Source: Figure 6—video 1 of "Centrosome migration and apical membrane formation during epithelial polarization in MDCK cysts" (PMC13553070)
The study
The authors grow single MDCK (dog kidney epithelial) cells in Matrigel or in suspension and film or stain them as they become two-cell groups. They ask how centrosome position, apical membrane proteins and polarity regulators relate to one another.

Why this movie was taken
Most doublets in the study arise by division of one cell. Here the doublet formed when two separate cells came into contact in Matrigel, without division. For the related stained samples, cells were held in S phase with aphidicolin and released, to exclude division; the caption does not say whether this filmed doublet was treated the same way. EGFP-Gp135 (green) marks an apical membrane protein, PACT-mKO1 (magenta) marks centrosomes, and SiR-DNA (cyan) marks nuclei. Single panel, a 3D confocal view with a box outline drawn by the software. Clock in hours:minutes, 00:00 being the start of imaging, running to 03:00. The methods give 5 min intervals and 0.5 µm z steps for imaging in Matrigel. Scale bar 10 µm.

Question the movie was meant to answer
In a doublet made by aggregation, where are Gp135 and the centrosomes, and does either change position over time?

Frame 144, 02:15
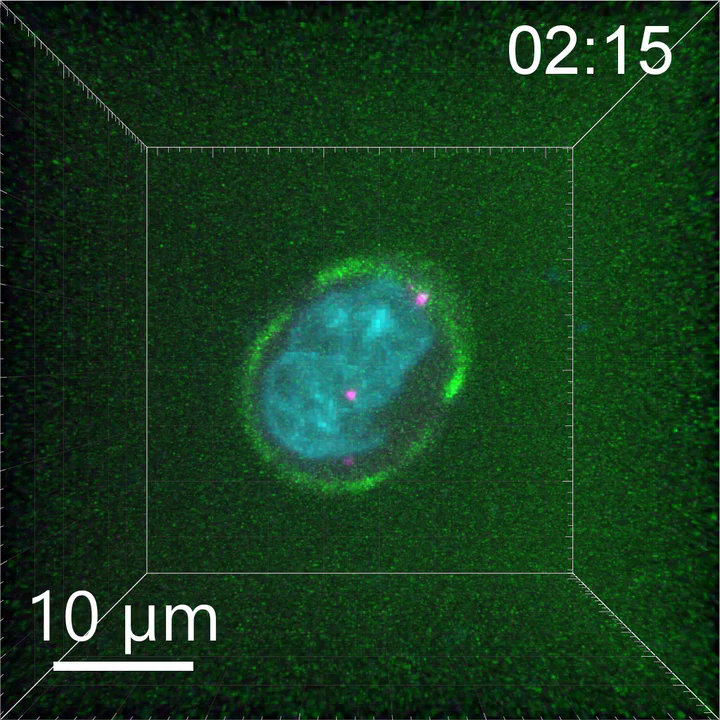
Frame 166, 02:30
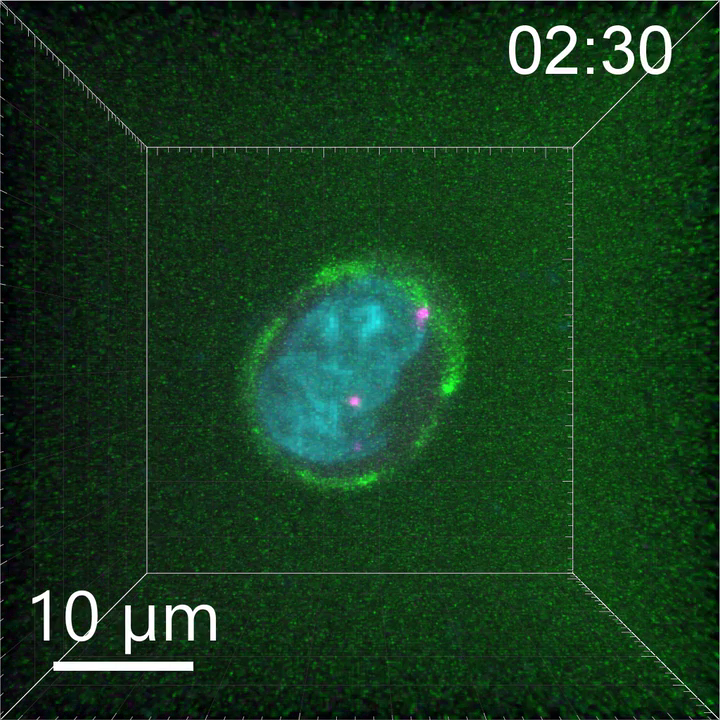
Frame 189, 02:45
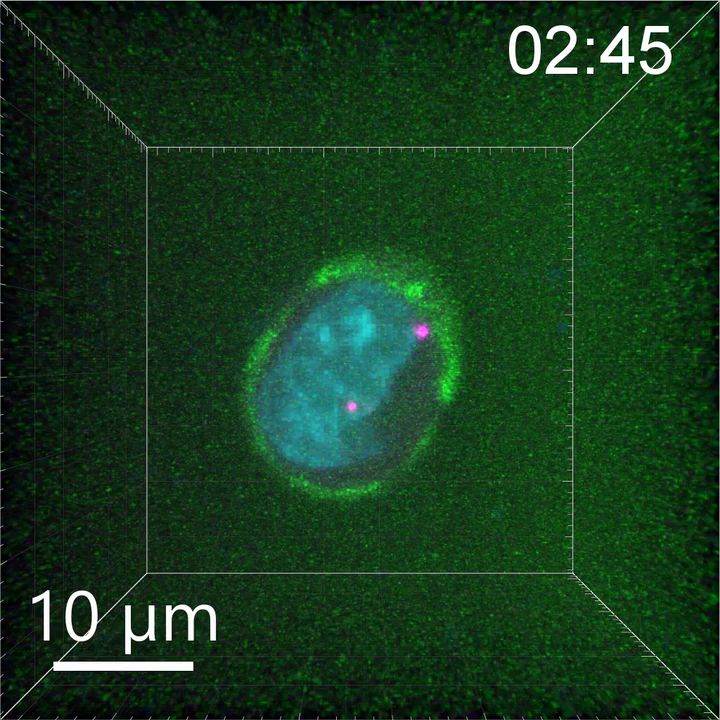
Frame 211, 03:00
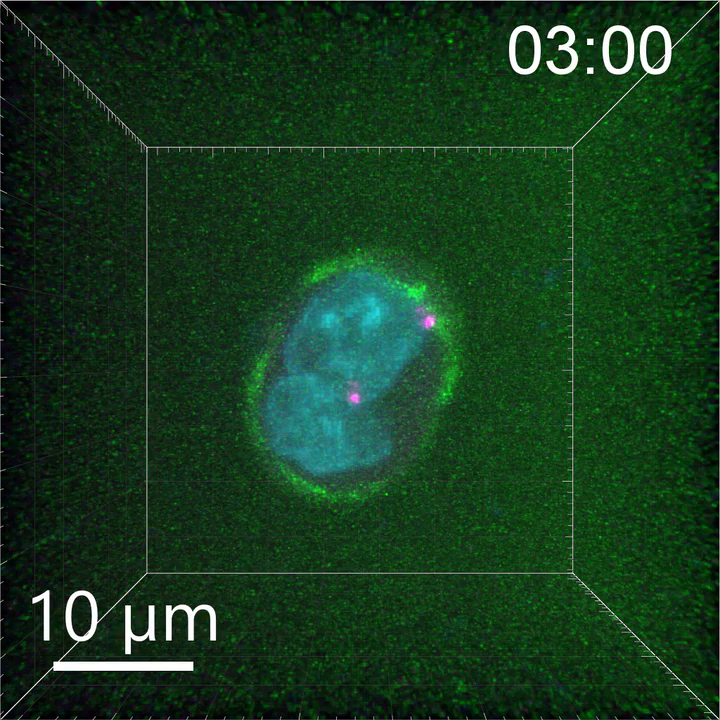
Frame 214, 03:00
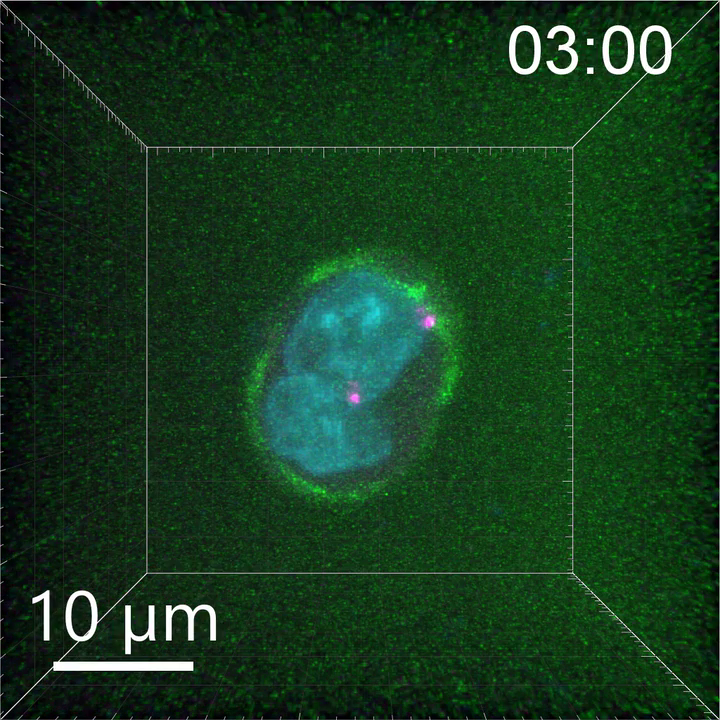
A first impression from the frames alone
One flank of the lower cell loses its Gp135 cap without any Gp135 gain at the contact. Seen: the end of the lower cap beside the nucleus-free cytoplasm fades from about 02:05-02:15. It breaks into a small isolated patch at 02:20-02:40, which is gone by about 02:50. The Gp135-poor stretch grows from a few micrometres to roughly 9 µm, while the upper cap and the far part of the lower cap stay bright for most of that time. Inference: apical protein may be cleared from one sector before any inner site receives it, so loss from the outside could be separable from delivery to the contact. Alternatives are a spreading contact, flow toward the rest of the cap, or tilt of the doublet that moves this membrane out of good projection.

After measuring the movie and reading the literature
Fading apical flank coincides with shifting cell pair
In the one filmed pair of kidney cells pressed together in gel, one edge of the outer coat of an apical protein fades, but its sharpest drop falls in the same five minutes as a change in the pair's posture, and the projected view cannot show whether the protein left that edge or whether any reached the contact.

The test that would decide this, measuring Gp135 per membrane area in the original z-stack, cannot be run on a rendered movie, and there is only 1 aggregated doublet (0 of 4 other movies opened has another).

Two MDCK cells that met in Matrigel wear Gp135 as caps on their outward surfaces, with a gap in the green rim at each side of the contact. The first reader saw the lower cell's cap fade beside one gap and suggested that apical protein leaves one sector before any inner site receives it.

The fade is seen. Following the rim with a fitted ellipse, the flank loses about 89% of its signal above background. It begins about 01:20, earlier than reported, with the steepest step at 02:05-02:10. A small patch lingers to about 02:45, and the dark stretch ends at about 7-9 um, depending on threshold. Bleaching alone does not explain it: the upper cap gains while the rest of the lower cap loses about a quarter.

The claim of no gain at the contact is untested. The nuclei cover the contact in projection from 01:35, and face-on membrane never rises above the haze even when the caps are full.

That makes posture matter, and posture changes. The nuclei overlap from 01:35, and the 02:05-02:10 step is the largest of 26 in flank, upper cap, outer haze, nuclear area and nuclear length, about three independent series. The upper cap then looks doubled. The best account, inferred, is that the doublet rolls or its cells slide and Gp135-poor surface turns into the silhouette.

Several measurements go against it. Flank and upper cap correlate at -0.91 only through trend, -0.38 detrended. The gaps had already moved by the 02:10 step. Flank and nuclear length do not rise and fall together within either half, and the flank stays dark when nuclear length recovers. Roll is put at 55% and true removal at 25%.

The source text reports outward Gp135 in aggregated doublets and gives internalisation as background; the passages read do not report this flank. Figure 6 could not be opened; the checklist is silent. Removal as a step before delivery is already described in fixed MDCK doublets, including a partially inverted class (PMC11609601). If real, what is left as new is one live example in one aggregated doublet.

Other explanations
1. True local removal of Gp135 by endocytosis, about 25%. For: about 89% local fall, a patch left behind, no recovery when the nuclear long axis recovers; the fall begins well before the 02:10 step. Against: no green structure appears in the visible nucleus-free cytoplasm (weak because the view is insensitive); sharpest step coincides with the posture change. Test needed, not possible here: endosome marker or photoactivation.

2. Lateral flow or retraction of the cap, about 10%. For: the bright lower-cap peak shifts from about 76 to about 85 deg. Against: the rest of the lower cap does not brighten (34.0 to 25.8).

3. Spreading of the contact over this flank, about 5% alone. For: the dark stretch widens at one margin. Against: the other gap does not widen steadily (16-40 deg at threshold 35). No membrane or E-cadherin marker, so the contact edge is not seen.

4. Bleaching, focus or display scaling, about 5%. Background is flat and the upper cap brightens while the flank fades. Against dismissing it fully: the rest of the lower cap also loses about 27%.

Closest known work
Nearest, opened and read in passages: PMC11609601 (IQGAP1, Genes Cells 2024). Fixed MDCK doublets grown from single cells for 24 h in Matrigel: 21% fully inverted, 39% partially inverted (Gp135 on less than 75% of the matrix-facing membrane), 8% with Gp135 entirely off the surface and in internal vesicles, 31% with a pre-apical patch (n = 323). It orders these as removal, vesicles, delivery; Rac1 and IQGAP1 act in removal, Cdc42 in delivery. Same: Gp135 partly missing from the outer surface, and removal separable from delivery. Differs: doublets from single cells, fixed, no flank followed in time.
Left as new, if the fade is true removal: one live example in one aggregated doublet, restricted to one flank next to a contact margin.

PMC8338993 (CD13, Nat Commun 2021; opened, passages): Caco-2; Par6 stays at the periphery without CD13 while Rab11 endosomes still accumulate inside. Same: surface clearance and inner delivery treated as separate steps. Differs: cells, marker, perturbation.

PMC4822036 (Rab35, Nat Commun 2016; abstract only): tethering of podocalyxin vesicles at the division site.

Searches for doublet rotation returned nothing close.

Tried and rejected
Bleaching and display scaling as sole cause: rejected. Repeated frames averaged so they are not counted as data. Nuclear bleed-through subtraction: three channel combinations all fall. Ellipse misfit: overlay and wide peak search agree. Gap length: threshold dependent, not relied on alone. The -0.91 flank-upper correlation as proof of roll: weakened by detrending. Gap migration as support at the 02:10 step: rejected, the gaps had already stopped. Gp135 gain at the contact: no test possible in this view. Roll measured in fig3-video1: only modest, band short axis 3.2-3.3 to 4.6 um and p95 197 to 166.

